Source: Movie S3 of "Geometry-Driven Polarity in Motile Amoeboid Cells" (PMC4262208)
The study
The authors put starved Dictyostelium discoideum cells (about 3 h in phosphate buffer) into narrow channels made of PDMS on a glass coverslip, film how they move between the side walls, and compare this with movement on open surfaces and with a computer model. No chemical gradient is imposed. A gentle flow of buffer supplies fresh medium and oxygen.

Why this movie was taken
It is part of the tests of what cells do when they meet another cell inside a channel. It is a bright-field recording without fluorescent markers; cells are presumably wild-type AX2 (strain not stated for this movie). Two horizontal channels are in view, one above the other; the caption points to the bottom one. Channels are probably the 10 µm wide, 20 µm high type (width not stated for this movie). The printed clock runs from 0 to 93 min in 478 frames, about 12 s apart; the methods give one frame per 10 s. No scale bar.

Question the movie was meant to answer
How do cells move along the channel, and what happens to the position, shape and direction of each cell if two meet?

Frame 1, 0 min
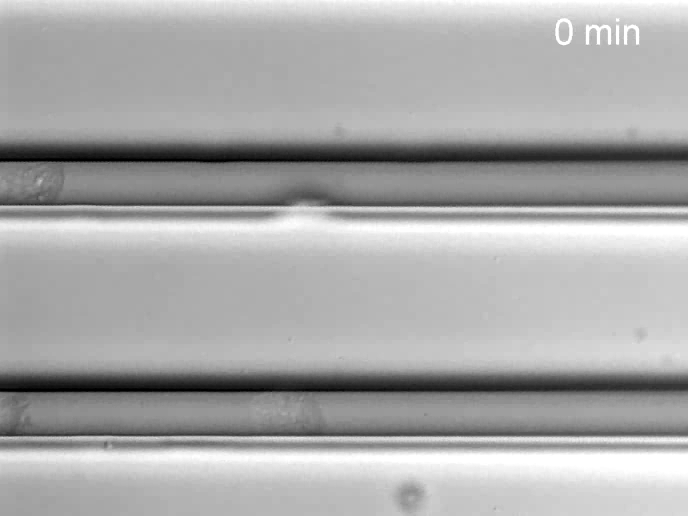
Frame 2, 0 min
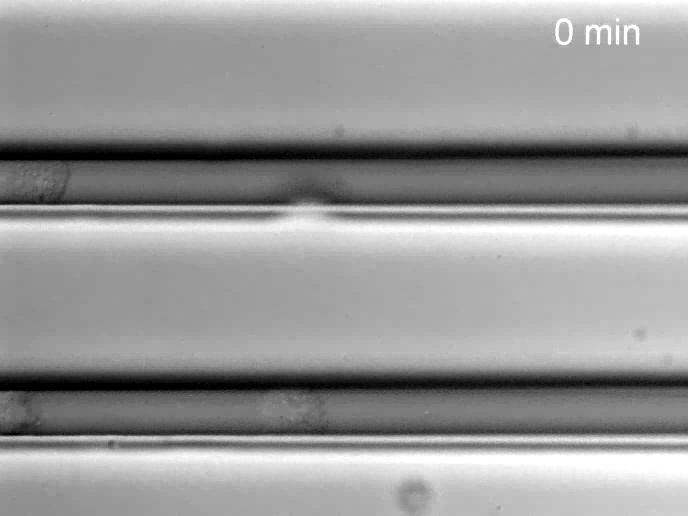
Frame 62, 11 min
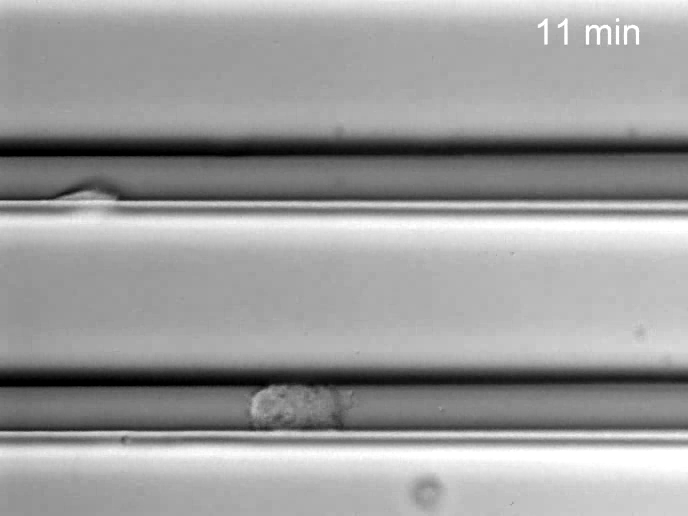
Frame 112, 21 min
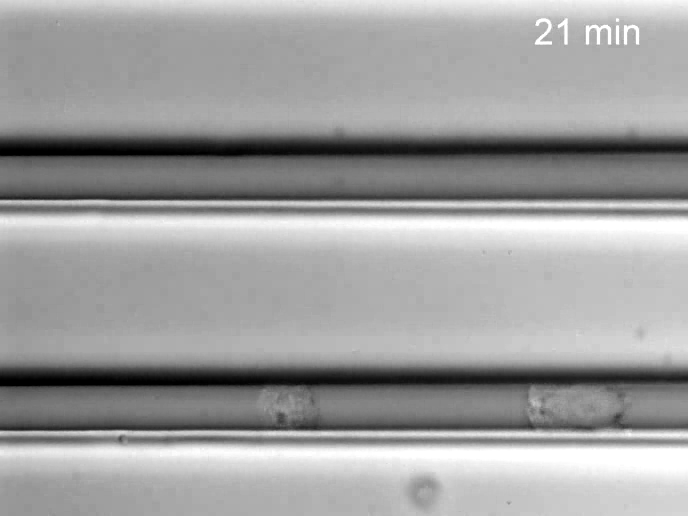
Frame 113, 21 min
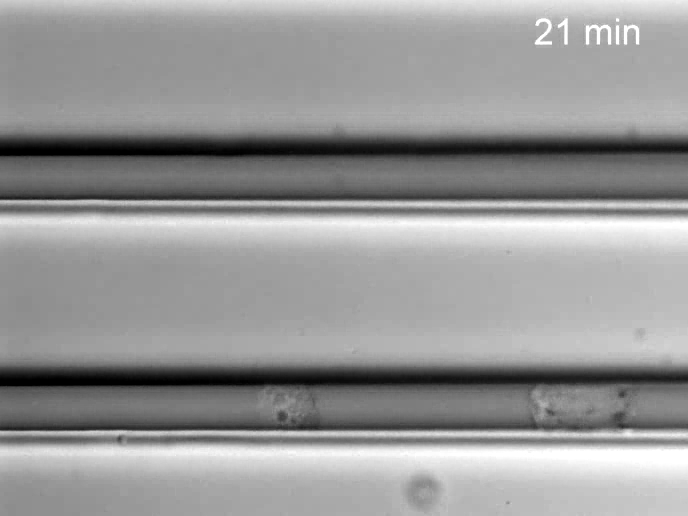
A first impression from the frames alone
A long cell passes a resident within a stretch no longer than itself, probably by going over or under it. The frames show a sharp boundary between the cells at 7 min. By 10-11 min there is one outline, no longer than the incoming cell alone, and by 13-15 min two separate cells, with the long one on the far side. Length and the large rear vesicle identify the traveller. Overlap in depth is inferred, because the channel may be about twice as tall as it is wide. Keeping polarity while squeezing past a neighbour that appears to fill the channel means that wall-to-wall in this view does not mean sealed.

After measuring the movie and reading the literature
Crawling cell passes a neighbour in narrow channel
In one filmed meeting, a travelling amoeba overlapped a stationary one that seemed to fill the channel and came out on the far side heading the same way, most likely by going over or under it, as the authors themselves report.

There is no depth recording of this meeting, so what follows separates a passage that is seen from a route that is inferred.

A resident amoeba shuffles on the spot in the lower channel while a long cell with a vesicle at its rear arrives from the left. They touch near frame 41 with a sharp dark line between them. The line breaks up at frames 47-49, and by frame 60 both fit in about 67 pixels, less than the long cell alone at about 88. By frame 74 two cells stand apart again, about 57 and 88 pixels long, with the long one on the far side.

Shortening alone would not prove passing. In the second meeting of this movie two cells also shorten, but their shared outline, about 84 pixels, stays longer than either cell (about 62), their boundary stays visible and the newcomer turns back. That makes one passing in two meetings.

Identity rests on several marks. The vesicle moves from x 188 at frame 46 to 238 at frame 58, and is again clear from 293 to 308 at frames 65-68, at the rear of the long cell. It is lost at frames 60-62 and weak beside them. Across the gap it moves nearly 8 pixels a frame, faster than before or after, so the passage ends in a surge and is not a steady glide. The resident's dark spots stay at about 275-291, though single spots cannot be matched surely before frame 60. The leading edge moves at 5.8 micrometres a minute before and 6.1 after, and the tracks cross.

The depth route fits a channel 20 micrometres high and 10 wide, which cells do not occlude according to the authors. Sideways passing also occurs: in Movies S1 and S2 walkers pass cells attached to one wall. No lengthwise dividing line is seen at full overlap here, but an oblique boundary at frames 63-69 leaves room for some sideways squeezing. Fusion was not tested with labels and is unlikely because two distinct cells re-emerge.

The finding is right but it is the authors' own. The Movie S3 caption says the walker passes across the random walker, and the discussion says above or below. Figure S3 shows only the rebound. Walking past is also a named collision outcome on stripes. Only the measurements are added here. Why one walker passed and another rebounded is untested.

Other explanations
1) Cells stay in line and the far cell is the former resident: needs length, rear vesicle, persistent movement and resident spots all exchanged in about one minute. For: the vesicle is lost f60-f62, and cells in line can shorten (134 or so px summed to about 84 in the second meeting would be 125 to 84 using f392 lengths). Against: that pair kept a visible boundary and stayed longer than one cell. About 3%. 2) Brief fusion: boundary fades at f47-f60, but two cells with their own lengths and spots re-emerge; no membrane or cytoplasmic label, so untested; about 2%. 3) Sideways passing along one wall, as in S1 and S2: no lengthwise dividing line at f50-f60, oblique boundary f63-f69; about 11% as the main route. 4) Splice, drift or focus artefact: below 1%.

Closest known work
PMC4262208 (opened): the same event with the same explanation; nothing conceptual is left as new, only lengths, vesicle track and speeds. PMC5161303 (opened): 'walk-past' is one of four outcomes of head-on collisions on adhesive stripes, reported as 1.6% in neural crest cells; same outcome, but sideways on flat stripes between two moving cells. PMC3773336 (not opened, search listing): micropattern collision assay. PMC7213982 (not opened, search listing): Dictyostelium contact following, a different outcome.

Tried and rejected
Automatic outlines merged with uneven illumination, so margins are by eye. An attempt to close the vesicle gap narrowed it to f60-f62 with weaker candidates at f59, f63 and f64, but did not close it. S1 f437-525 shows no meeting. S1 f561-715 is out of focus and not used. S4-S6 not opened: captions describe single walkers.

